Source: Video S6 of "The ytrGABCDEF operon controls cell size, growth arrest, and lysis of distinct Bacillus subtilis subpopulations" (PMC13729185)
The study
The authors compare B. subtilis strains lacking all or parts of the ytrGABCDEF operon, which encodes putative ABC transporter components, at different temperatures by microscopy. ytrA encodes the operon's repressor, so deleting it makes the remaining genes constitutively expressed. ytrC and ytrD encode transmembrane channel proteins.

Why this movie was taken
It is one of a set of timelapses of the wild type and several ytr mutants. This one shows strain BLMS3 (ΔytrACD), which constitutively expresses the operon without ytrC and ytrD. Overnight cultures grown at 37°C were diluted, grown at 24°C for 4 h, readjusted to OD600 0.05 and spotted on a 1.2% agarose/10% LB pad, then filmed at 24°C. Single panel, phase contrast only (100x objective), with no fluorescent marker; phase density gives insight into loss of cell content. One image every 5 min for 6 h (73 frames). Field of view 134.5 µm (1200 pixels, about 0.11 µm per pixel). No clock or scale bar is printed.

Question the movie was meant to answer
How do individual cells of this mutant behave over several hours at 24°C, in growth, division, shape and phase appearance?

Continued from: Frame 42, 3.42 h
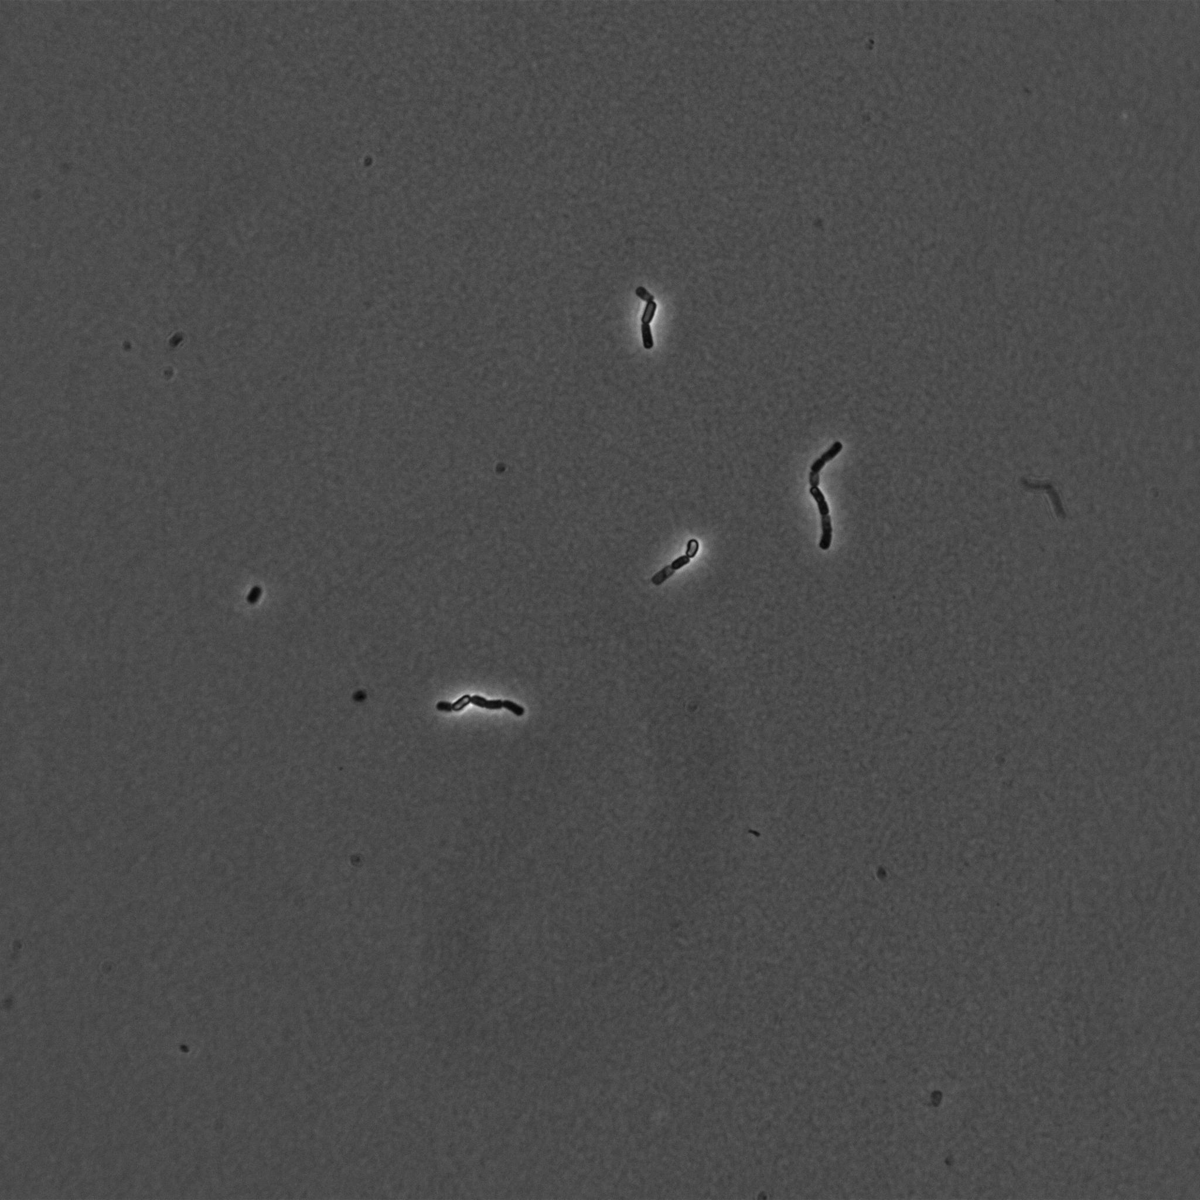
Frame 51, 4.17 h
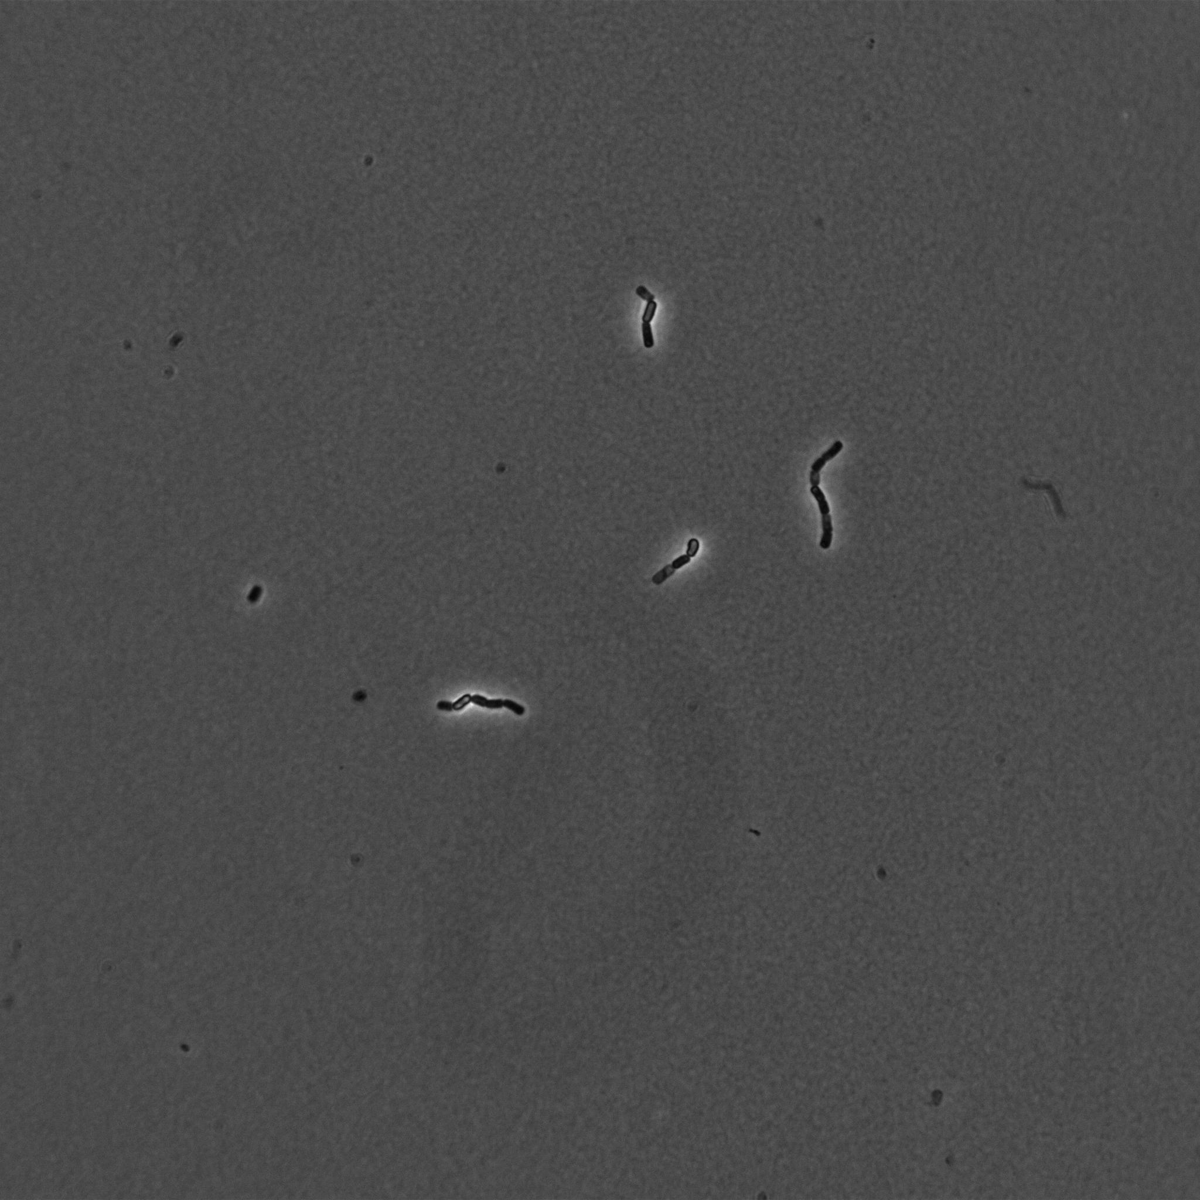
The teardrop cell loses its bright centre steadily while the other BLMS3 cells stay arrested through 4.17 h. Its interior falls from clearly brighter than the medium to about the medium's level, in one direction frame after frame, and its outline holds. Focus flicker would go both ways and would also affect the other bright cells, whose centres change little. The cell is probably becoming less refractile, by taking up water or slowly losing solutes, or else is settling flatter.

The compartment that emptied in the hooked chain stays grey, and its neighbours stay intact. The loss therefore remains one cell's event and does not refill, as expected if the membrane failed. The grey end cell is unchanged.

Chain lengths, bends and junctions match those at 3.42 h, and no cell divides, separates or bursts. The failure to grow is shared by dense and damaged cells alike, while wild-type cells in the same assay have multiplied into large groups by this time. That points to a common state linked to the strain, although this one field cannot prove the cause or separate death from dormancy.

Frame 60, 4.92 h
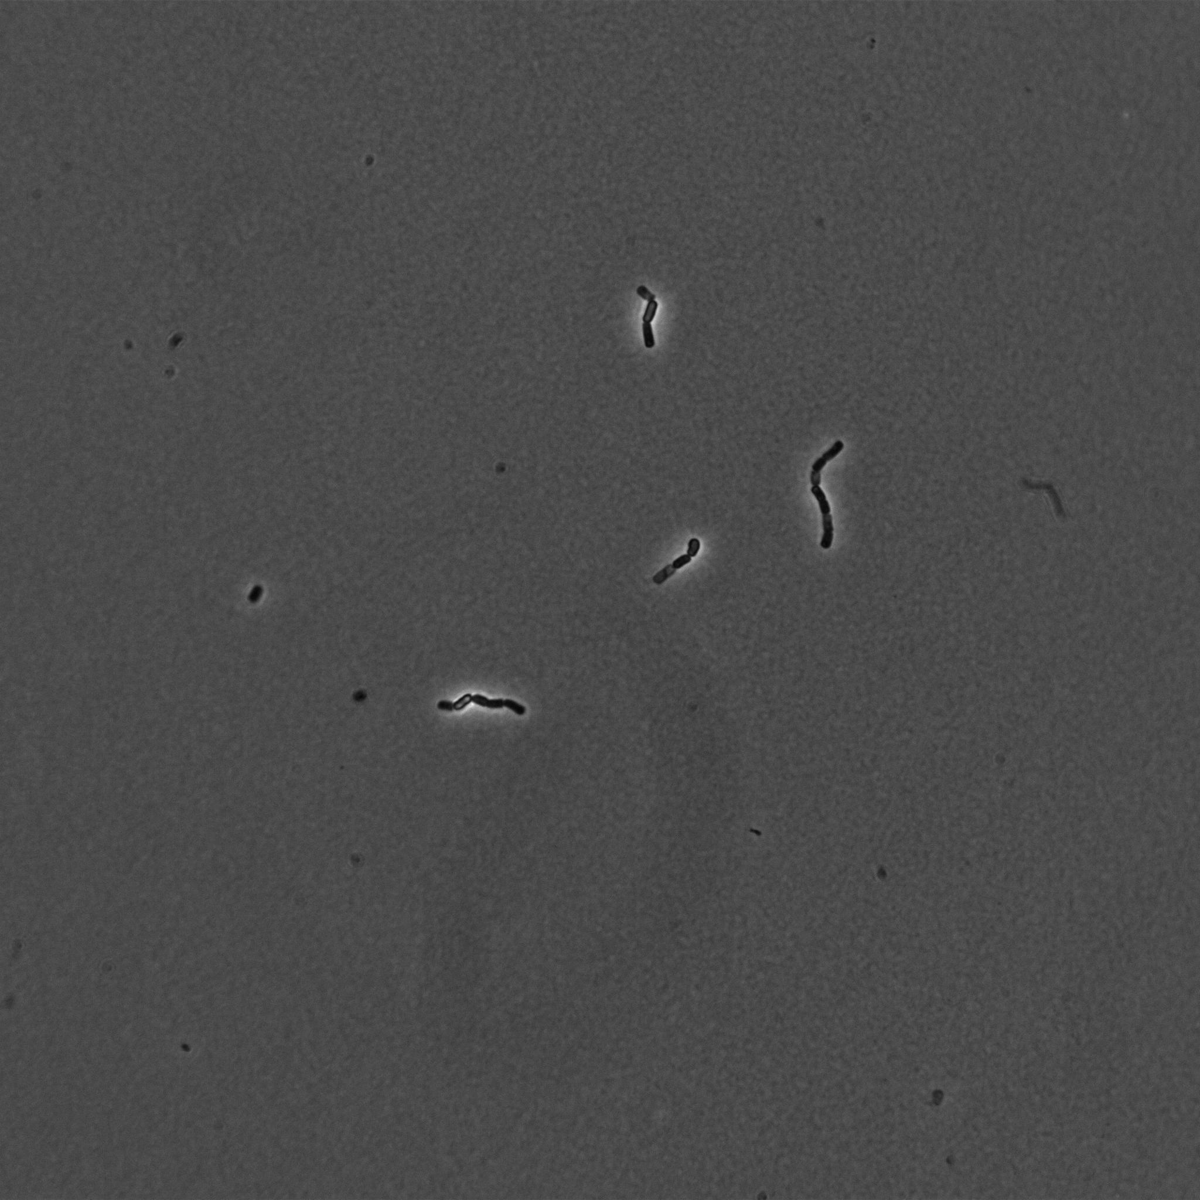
The teardrop cell continues the steady darkening under way since about 2.5 h, while the BLMS3 chains remain arrested through 4.92 h, with the same lengths and junctions and no division or lysis. Its interior passes from about the medium's level to distinctly phase-dark, though still less so than the dense cell beside it, and the swollen outline holds. The grey end cell of its own chain and the bright cells of the hooked and five-cell chains stay much as they were, so a focus shift of the whole field is unlikely; settling of this one cell could still contribute.

Refilling in a cell that is not growing is improbable. A thick or very dense cell looks bright-centred in phase contrast because its signal reverses, and the strong halo fits that. Darkening then means the cell is becoming less refractile or thinner, through water uptake or slow loss of solutes. The pace, over hours, is unlike the hooked-chain compartment, which lost its contrast within 5 min, so this looks like slow dilution or leakage and not sudden membrane failure.

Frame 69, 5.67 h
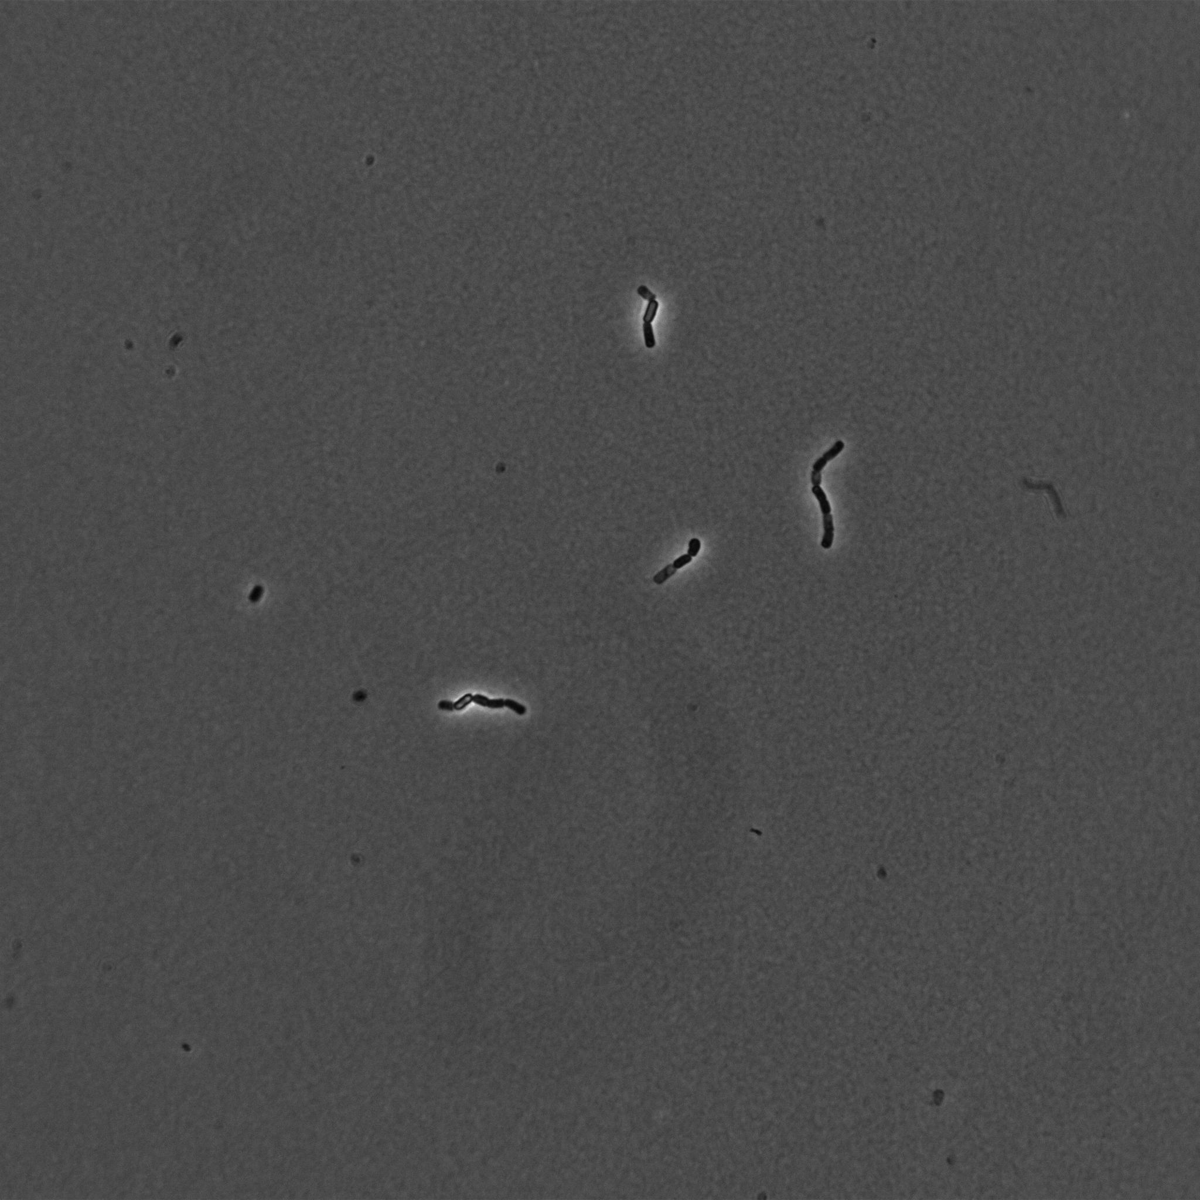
The teardrop cell finishes its change while the other BLMS3 cells stay arrested. After hours of gradual dimming its interior drops faster between 5.00 and 5.25 h, then stays uniformly dark, slightly darker than the dense cell beside it. Its halo also weakens and its outline is marginally wider than during its brightest period, about 1.2 µm against 1.1 µm. One direction over three hours, ending in a stable state, argues against focus flicker, although settling flatter on the pad remains possible.

If the bright centre came from phase reversal in a dense or thick cell, the interior has become less refractile, and the slight widening favours water uptake, with or without slow solute loss. Darkening alone does not show recovery, because the cell neither elongates nor divides. Nor does it look like lysis, because the cell has not turned grey like the emptied compartment of the hooked chain.

The bright cells of the hooked and five-cell chains and the grey compartments persist, and every chain keeps its length and junctions. Nearly six hours without growth leaves death, dormancy and a very long lag unresolved.

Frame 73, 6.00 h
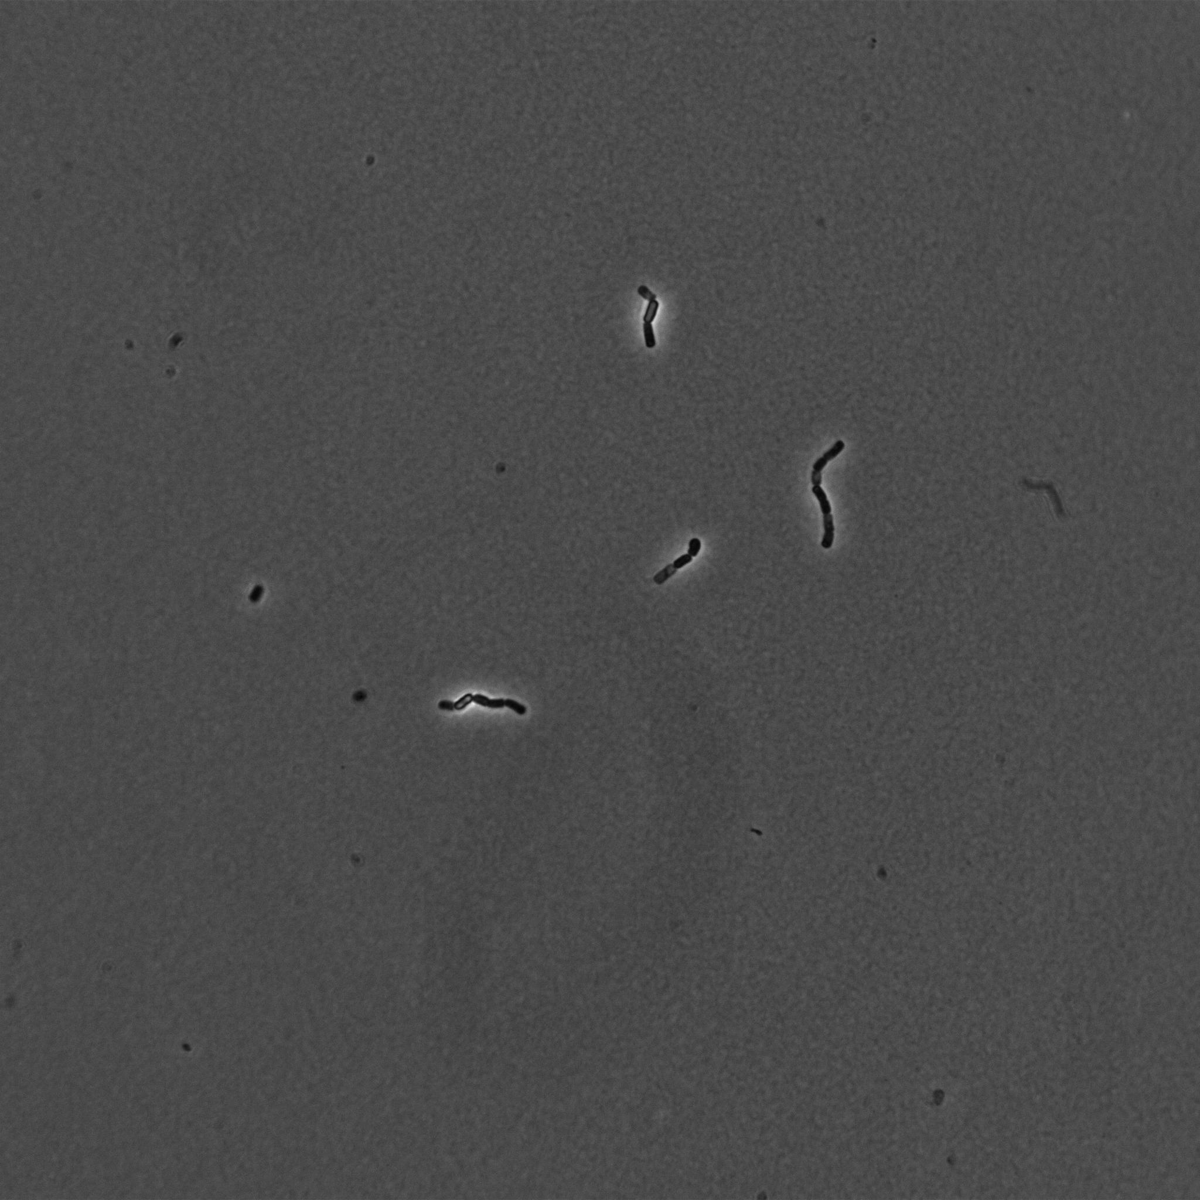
The BLMS3 cells end the six hours as arrested as they began: between 5.67 and 6.00 h no chain lengthens, and no cell divides, separates or bursts. The teardrop stays uniformly dark with its outline intact, so its change has settled into a stable state without either regrowth or lysis within this movie. The hooked chain's emptied compartment stays grey.

The cells now fall into three groups. The bright-centred cells of the hooked and five-cell chains keep strong halos and are probably dense or thick. The evenly dark cells keep their cytoplasm. The grey, weakly haloed compartments, such as the teardrop chain's end cell, fit lost content.

Over six hours, then, these cells fail to grow while mostly keeping their walls and phase density. Wild-type cells in the same assay fill much of the field by this time, so the general protocol supports growth, and a link to the mutation is plausible. This field holds few cells, and it cannot tell death from dormancy or a very long lag; a viability stain or a shift to richer, warmer conditions would.

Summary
A growing *B. subtilis* rod holds dense cytoplasm under turgor, lengthens by inserting side wall and divides at mid-cell. BLMS3 should make YtrG, YtrB, YtrE and YtrF constantly without the channel proteins YtrC and YtrD. Its cells began as short chains and one solitary short rod, and stayed arrested for six hours: the longest, hooked and five-cell chains kept their lengths within about 2%, with no division, separation or bursting.

Phase density changed in single cells. The swollen teardrop brightened and shrank slightly between 0.42 and 0.50 h, dimmed steadily from about 2.5 h and was uniformly dark by 5.25 h. One cell of the five-cell chain brightened abruptly at 1.83–2.00 h. A short compartment of the hooked chain lost its density between 2.83 and 2.92 h and stayed grey, the clearest content loss. Several dense cells darkened slowly over the whole movie, including the one with a bright pole at the longest chain's central bend. The grey compartments, including the one at that bend, were grey from the first frame and hardly changed. Walls mostly held while growth was absent.

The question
The movie answers in part. Growth and division are clear: there is no net elongation and there are no new cells, whereas wild-type cells in the same study nearly double their total length by 1.17 h and fill much of the field by 6 h. Shape is mostly rod-like and stable, with one cell swollen from the start. Phase appearance is mixed: dense cells, bright-centred cells that are probably over-dense or thick, and grey cells that have probably lost contents, one of them during filming. This fits other work describing non-growing, lysis-prone small cells in this strain (PMC13729164) and a long lag at low temperature (PMC12772383). The few cells and the missing viability marker leave death, dormancy and very long lag open, and one field cannot prove that ΔytrACD causes the arrest.

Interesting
First, the teardrop shrank and brightened in one step, then dimmed over hours without bursting. It may have lost water suddenly and later taken it up or slowly lost solutes. I am sure of the sequence, but not of its cause. Quantitative phase imaging with focal stacks and propidium iodide would separate density change, membrane failure and settling.

Second, the hooked-chain compartment emptied within 5 min while its neighbours stayed intact. A rod in the ΔytrA movie faded just as abruptly. Membrane failure confined by completed septa is likely; I am fairly sure. A membrane dye plus propidium iodide would test it.

Third, emptied cells kept their walls, and siblings stayed joined. Other work finds that cold promotes autolysis and that the operon seems to promote lysis (PMC12772383), yet related mutants have thicker walls (PMC8060467). I am confident of the persistence, much less of the cause. Lysis assays, wall electron microscopy and an autolysin-deficient BLMS3 would test it.

